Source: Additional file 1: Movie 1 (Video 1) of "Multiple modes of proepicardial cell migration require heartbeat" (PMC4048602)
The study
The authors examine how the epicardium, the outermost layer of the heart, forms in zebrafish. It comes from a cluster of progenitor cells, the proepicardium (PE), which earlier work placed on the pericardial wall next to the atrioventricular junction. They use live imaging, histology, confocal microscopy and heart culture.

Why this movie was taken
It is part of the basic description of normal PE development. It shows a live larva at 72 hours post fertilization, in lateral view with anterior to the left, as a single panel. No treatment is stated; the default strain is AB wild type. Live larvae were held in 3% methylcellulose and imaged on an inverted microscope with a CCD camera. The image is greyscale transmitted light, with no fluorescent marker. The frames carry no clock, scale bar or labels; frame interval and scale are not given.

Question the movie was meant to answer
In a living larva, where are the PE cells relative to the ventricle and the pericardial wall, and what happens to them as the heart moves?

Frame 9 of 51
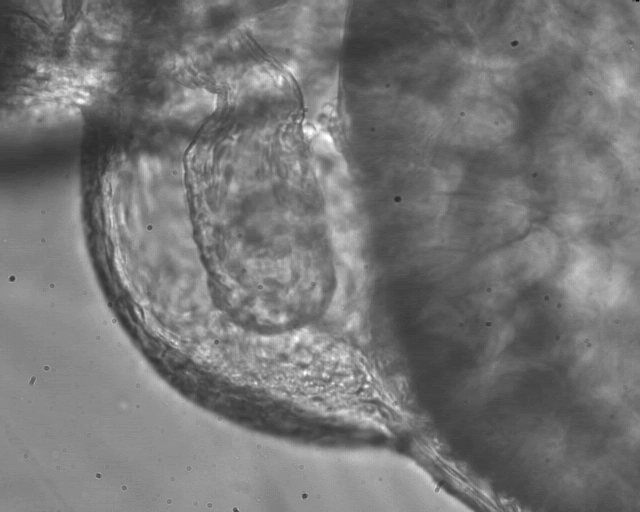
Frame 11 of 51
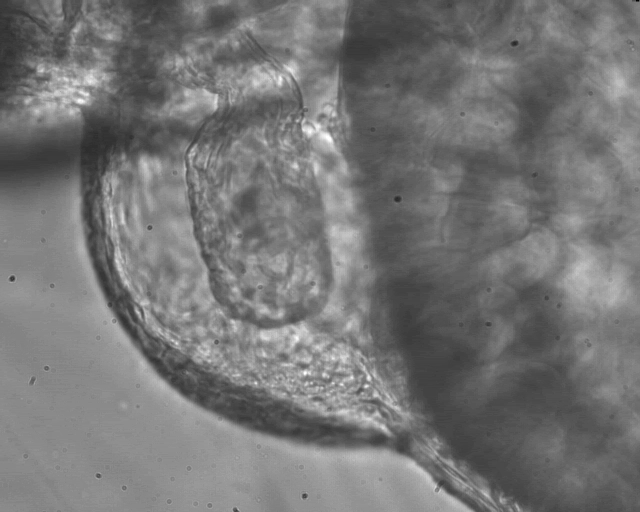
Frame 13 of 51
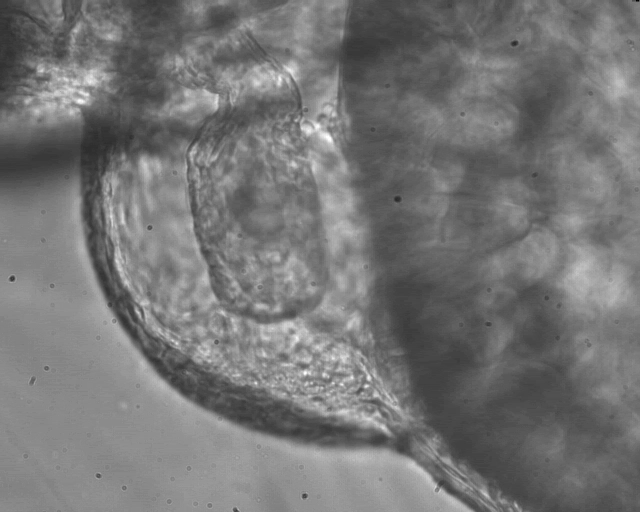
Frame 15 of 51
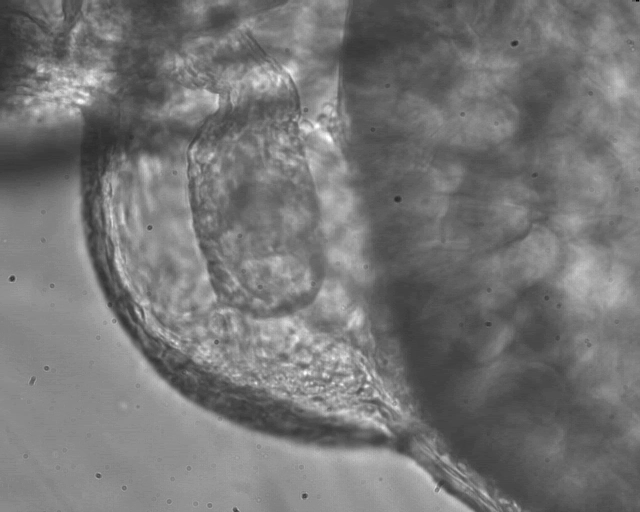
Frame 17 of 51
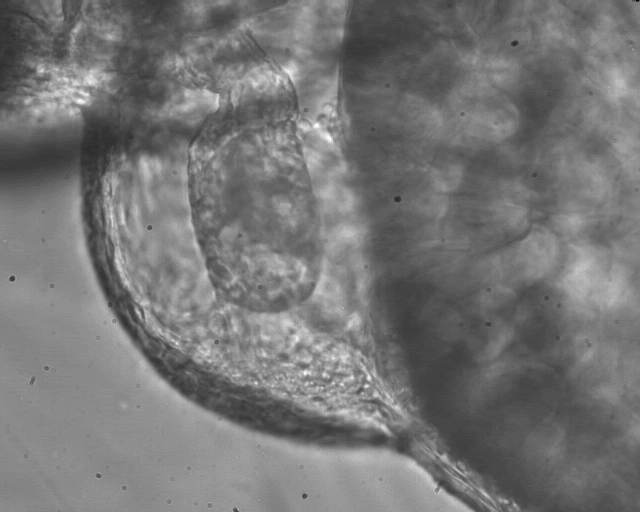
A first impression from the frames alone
Deformable tissue links the wall-anchored PE candidates to the moving ventricular neck and stretches during systole. Seen: a bright rounded profile touches the neck (clearest in frames 9-17). It flattens and is drawn out as the neck withdraws (17-24), then persists as a thin line (26-49) while the knot stays put. The neck outline looks peaked where the line meets it around frames 24-35, as a surface under local pull might. Established: most zebrafish PE cells are reported to be released into pericardial fluid, with a smaller pool transferring by direct contact. Inference: this may be a PE protrusion or cell bridge loaded cyclically by the beat, so that heartbeat both stretches and renews the contact. The main alternative is dorsal pericardial lining or mesocardium seen edge-on, which would also be deformable and form the edge of the pocket.

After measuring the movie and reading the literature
Tissue bridge to beating ventricle lengthens within one beat
In one living 3-day zebrafish larva, a strip of tissue runs from a nearly still clump of cells on the heart-sac wall to the ventricle, and the visible distance it spans grows about 1.7-fold as the ventricular neck moves away; the strip is the cell bridge the paper already reports, and the movie covers less than one heartbeat.

What cannot be shown comes first. This is one larva, one transmitted-light plane and less than one beat, with no companion movie. Identity, depth, tension and repeated stretching cannot be tested, and renewal of contact is conjecture.

Epicardial precursors must cross from the pericardial wall to a moving ventricle. The first reader saw a deformable strand across that gap. A strip is there from frame 1. Its upper edge can be traced above a clear-fluid null in 46 of 51 frames starting 5 px from the neck, but in 42 of 51 starting 3 px away; the weakest run is frames 24-29. The knot on the wall moves only 1-2 px while the neck moves about 15 px. The span grows from 21.6 to 36.5 px, or 21.9 to 39.0 px horizontally with the neck located without optical flow.

Two measurements limit the claim. Motion that grades from neck to wall also appears where no strand exists, though over a shorter distance, so part of it is flow smoothing. And the span follows neck position rather than contraction as such: it shortens in frames 1-8 while the ventricular tip is already rising, lengthens in 9-31, then stays long through most of the refilling recorded.

The reader's details also need correction. A dome persists beside the neck to the end, and peaking of the neck was not established. The 'fluid pocket' is probably blood-filled atrium or AV region: its brightness varies much more than the pericardial space (16.2 against 1.8), and Figure 1A shows a reddish chamber there. Some upward motion may therefore be an atrial roof rising. A dark line separates the strip from what lies beneath in 8 of 9 frames from 42 to 50, but not in 40-42.

The best explanation, at about 0.6, is the authors' own: this is the PE bridge. Their movie legend says the cluster is attached simultaneously to wall and ventricle, Figure 1C-D shows a tcf21-positive bridge in fixed hearts, and they saw no bridge in hearts without a beat. The link is thus already published. What I did not find in the source text read, or in passages of the related papers opened, is the change in span within a beat; Peralta 2013 was not opened.

The remainder is modest: in one larva, the bridge spans a 1.7-1.8-fold change in projected distance without visible detachment. Whether it carries load, or whether this helps cells transfer, needs labelled, gated three-dimensional imaging.

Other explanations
(a) Atrial/AV-canal roof or its lining. For: the region below varies like flowing blood; the strand rises about 10 px as the ventricle empties, as a filling atrium's roof would; Fig 1A shows a reddish chamber below the PE and Fig 4A, a ventral view, shows a blood-filled atrium beside the ventricle at 72 hpf. Against: in 8 of 9 frames (42-50) a dark gap of at least 3 grey levels separates the film from what lies beneath, deepening from 5 to 19; but no such gap in frames 40-42 and only 0.7-1.8 in 38-39, so separate layers are shown only late. The dome looks cell-like. About 0.25.
(b) Dorsal pericardial lining or mesocardium edge-on. For: continuous line, quiet region above (2.4). Against: Fig 1A shows a clear space above the PE with its own dorsal border; the anterior pericardial space is equally quiet (1.8). About 0.1.
(c) Objects at different depths overlapping. For: one transmitted-light plane; edge lost near the neck in frames 24-29; no-strand flow also grades. Against: edge traced in 46 of 51 frames. About 0.05.
(d) Drift or display artefact. Rejected: drift at most about 0.6 px; motion seen in raw kymographs.

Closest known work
Nearest: PMC4048602 (source, opened). Same structure, stage and movie, same claim of simultaneous attachment; left over as new is only the measured change in span within a partial beat, in one larva. PMC4050495 (opened, passages): zebrafish review; release is the main route, and single cells near the arterial pole transfer by direct contact (under 10% of epicardial cells). PMC5450847 (opened, passages): mouse villi, cysts, direct contact. PMC6633599 and PMC7754311 (opened, passages): PE extrusion and signalling, role of heartbeat. No within-beat span measurement in the passages read of any. PMC4164227 (opened, passages): nothing relevant. Peralta 2013, the most likely place for live contact data, and Rodgers 2008 were seen only as citations and not opened.

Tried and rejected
Neck peaking by darkest ridge: failed, jumps between structures and a fixed speck. Edge continuity from fixed x 294: confounded by the ventricle in early frames (34 of 51), rerun from the moving neck. Graded flow as proof of linkage: rejected, a no-strand control grades too. 'Lengthens in step with contraction' (r = -0.86): narrowed, since sign and strength differ by phase. First tip measure locked on static skin, replaced, unreliable after about frame 46. Assigning stretch to one segment: rejected, notch tracks worst. Literature searches in checks gave nothing closer.

